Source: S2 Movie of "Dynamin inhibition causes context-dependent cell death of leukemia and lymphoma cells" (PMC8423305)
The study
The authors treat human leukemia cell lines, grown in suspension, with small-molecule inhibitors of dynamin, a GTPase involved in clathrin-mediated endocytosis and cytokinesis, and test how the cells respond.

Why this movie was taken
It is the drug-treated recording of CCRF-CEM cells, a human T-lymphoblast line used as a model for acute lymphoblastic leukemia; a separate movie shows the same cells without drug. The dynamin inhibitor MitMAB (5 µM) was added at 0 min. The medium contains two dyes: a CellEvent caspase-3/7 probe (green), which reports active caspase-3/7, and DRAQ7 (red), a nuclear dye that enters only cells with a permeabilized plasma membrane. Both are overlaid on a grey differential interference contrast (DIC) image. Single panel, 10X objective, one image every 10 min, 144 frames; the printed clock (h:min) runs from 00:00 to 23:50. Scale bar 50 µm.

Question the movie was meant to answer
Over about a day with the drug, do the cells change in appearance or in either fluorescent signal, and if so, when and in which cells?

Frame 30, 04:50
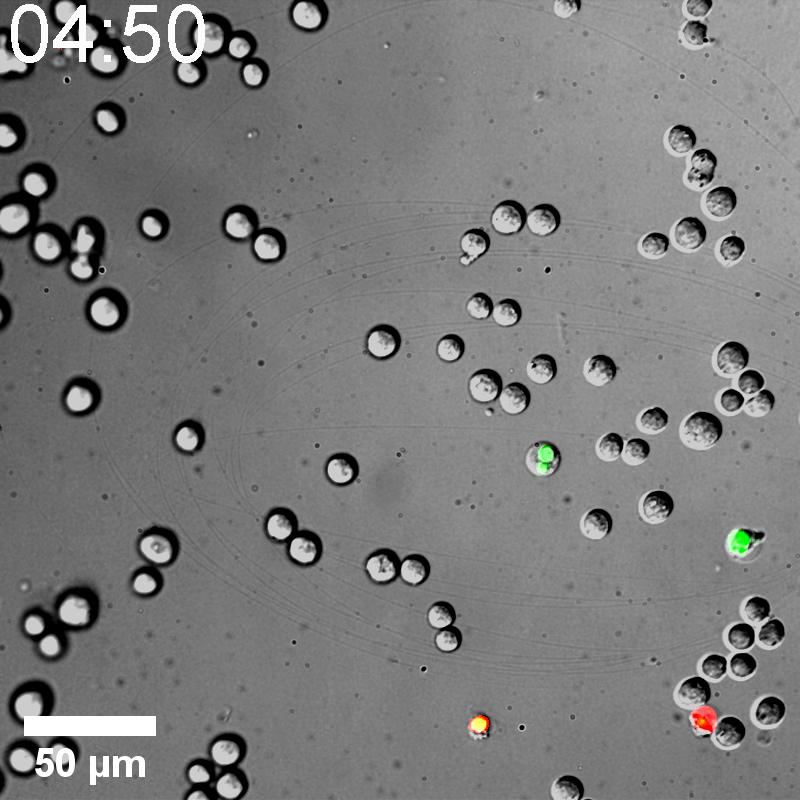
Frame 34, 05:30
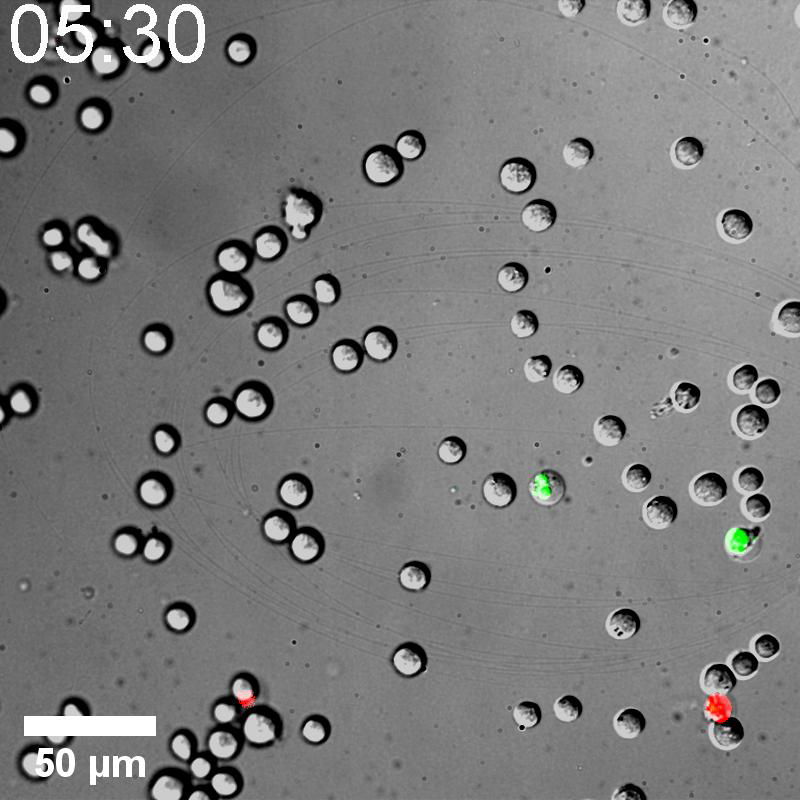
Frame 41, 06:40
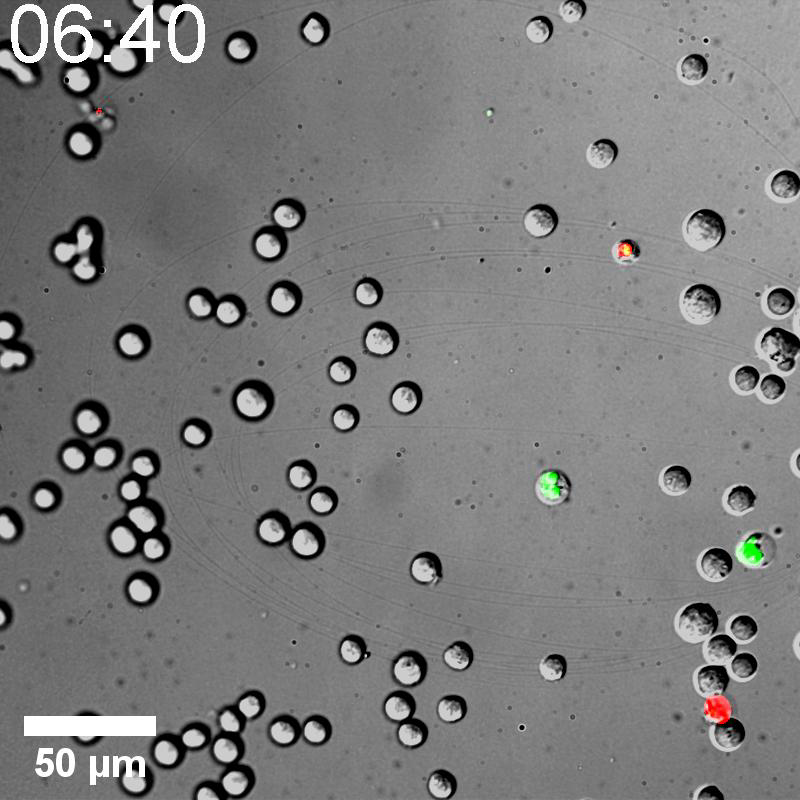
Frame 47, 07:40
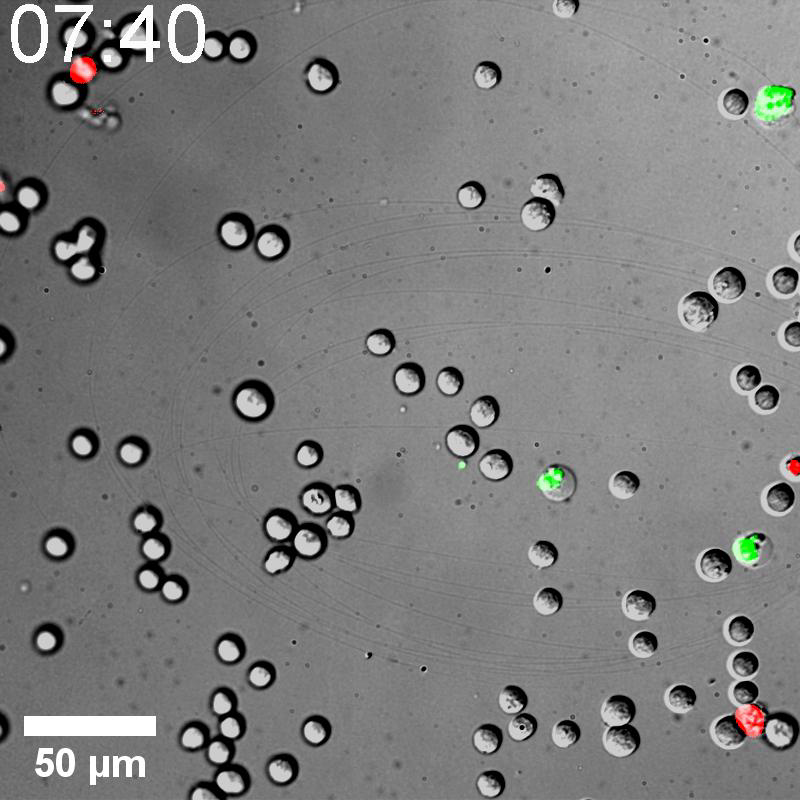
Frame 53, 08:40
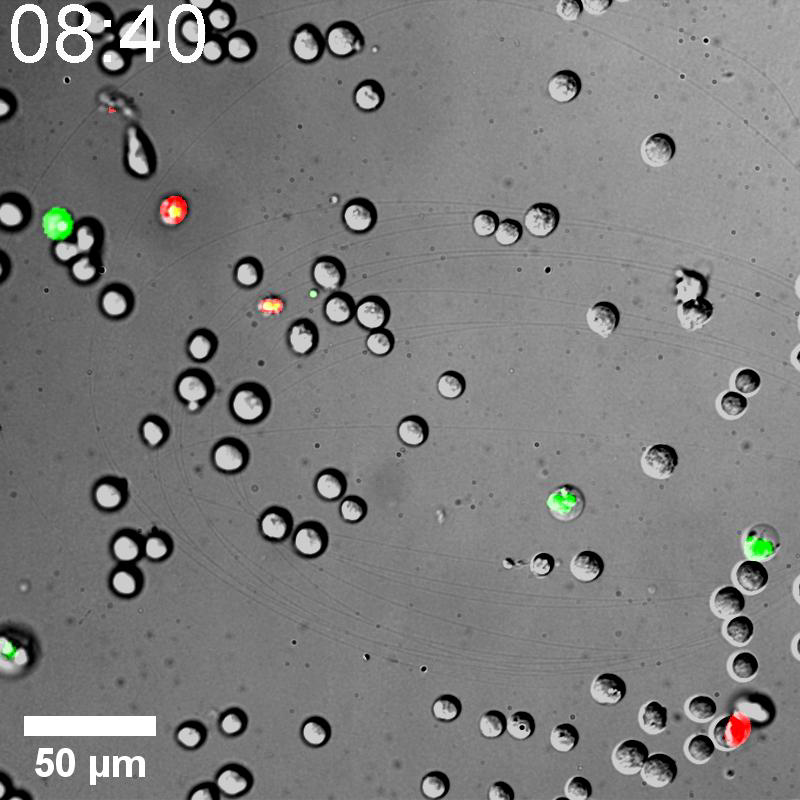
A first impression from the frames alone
An unlabelled dumbbell or Y-shaped cell group stays joined and alive-looking for about 20 hours. Frames: at 02:40-03:20 this spot holds a cluster of round cells. By 04:00 two of them look like one dumbbell with a narrowed middle. From about 06:40 a Y-shaped trio with an elongated, waisted member keeps the same place until 23:50, while other cells join and leave. It never shows CellEvent or DRAQ7. Established: dynamin contributes to the final separation of daughter cells. Inference: this could be a stalled division with a persistent bridge, which would be the closest thing here to the expected dynamin phenotype and one that does not lead to death within a day. Cells stuck flat to the substrate and pressed together, or overlapping DIC halos, could look the same, and weak CellEvent is poorly detected in this region.

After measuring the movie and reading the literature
Joined cell trio is probably clumping, not stalled division
A Y-shaped group of leukemia cells that stays together for about 17 hours under a dynamin inhibitor is best read as normal-sized cells stuck together, because at least one member joins from outside and the narrow neck appears between different pairs, although ordinary touching neighbours do not show such necks.

The first reader saw a dumbbell or Y-shaped group of unlabelled cells and asked whether it was a division stalled by the dynamin inhibitor. The direct tests, a membrane or midbody marker and dye transfer, cannot be run on this movie, and everything below rests on one group.

The group is real. It sits beside a fixed speck from 05:50 to 23:10 with no dye signal of its own, while labelled cells in the same corner are easily detected. It then leaves the speck and enters the larger cluster, still in contact.

One result supports the first reader's surprise. Using the same brightness rule, a neck joins two lobes in 45 of 105 group frames, but in none of 82 frames of other touching round pairs, apart from one false hit. The waists are therefore not what the microscope does to any two neighbours; these cells must be stretched, overlapping or bridged.

A stalled division still fits poorly. At frame 23 the spot holds three separate round cells. A two-lobed body at frame 24 shrinks to the area of one cell by frame 28, so a cell left, slid out of view or, less likely, fused. The left arm of the Y comes with a chain of passing cells at frames 34-37. The neck then joins top and left in 32 frames, top and bottom in 9, and bottom and left in 4. A bridge between two daughters should not move to other pairs, although most necks here do belong to one pair, and the changes come mainly after frame 95. The footprint fits three ordinary cells; a hidden fourth cell is possible, particularly late.

In the untreated movie one doublet stays in contact in all 86 frames from 45 to 130, and two cells remain beside a dead fragment at frames 80-144. Lasting association therefore does not need the drug, though those cells lack smooth necks. In the treated movie one large cell divides at 13:40-13:50 and its daughters stand apart by 15:20. This single case shows that division can finish in the drug, not how often.

The paper shows the group unremarked in Fig 5A and reports no rise in G2/M or polyploid cells with MitMAB (Fig 6), which argues against a common defect but not a single event. In HeLa cells the same drug causes furrow regression and binucleate cells (PMC3142233), a different outcome.

I conclude that adhesion of stretched or overlapping cells is most likely. Its cause, the anchor and any role of the drug are untested, and a fine bridge between two members remains possible.

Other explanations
1. Stalled division with a persistent bridge between two members: about 8%. For: top-left is joined in 32 of 45 joined frames; necks are absent in 82 other pair-frames; cells move together at 140-144. Against: the left member arrives at frames 34-37 from a passing chain; no parent rounds and furrows at this spot in frames 1-36; necks also join top-bottom (9) and bottom-left (4). The early top-right pair is already in contact at frame 1, so sisterhood of that pair is not excluded, but it shows dark borders at frames 12 and 14-23. One nearby large round cell divides at frames 83-84 (13:40-13:50) and its daughters stand apart at frame 93: n=1, showing that division can finish in the drug, not how often.
2. A hidden or flattened fourth cell, itself bridging the lobes: about 10%. For: dark band on the right; extra lobe at frames 94, 115, 136; larger late footprint. Against: three-cell footprint through frame 74.
3. Fusion or furrow regression at frames 24-28: about 4%. For: two lobes become one elongated body. Against: final area is that of one cell (263 px).
4. Frozen dead group: rejected; shapes change constantly and carry no dye.

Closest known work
PMC3142233 (opened passages), nearest: MitMAB-treated HeLa cells complete ingression, fail abscission, and the furrow regresses to a binucleate cell, often followed by apoptosis. Same drug and 10 min imaging; different cell type, dose and outcome (no lasting multi-cell Y).
PMC8423305 (source, opened): same cells and drug; no G2/M or polyploid increase; group not described.
PMC3741384 (title and abstract opening only): multilobular cells from uncompleted cytokinesis in suspension; shape similar, but here at least one lobe arrives from outside.
PMC7349263 (abstract opening only): motility of treated leukemia cells.
Left as new: only the description of this one clump; no new biology is shown.

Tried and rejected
- Fixed-position neck test: misses necks when lobes move (frame 138); replaced by a check.
- Count of waisted two-cell blobs: invalid, most hits in the drug movie were one large textured cell at x 230, y 379.
- Automatic search for large dividing cells: failed its positive control (missed that same cell), so no division rate is claimed.
- "DIC halos alone make the waist": weakened by 0 real necks in 82 other pair-frames; that control excludes strongly overlapping or stretched cells by its distance limits, so it tests ordinary round neighbours only.
- Area loss at frames 24-28: cannot separate departure, overlap or fusion.
- Literature searches gave no direct precedent in the titles and openings returned.
- Cell identity across 10 min gaps is inferred from position.

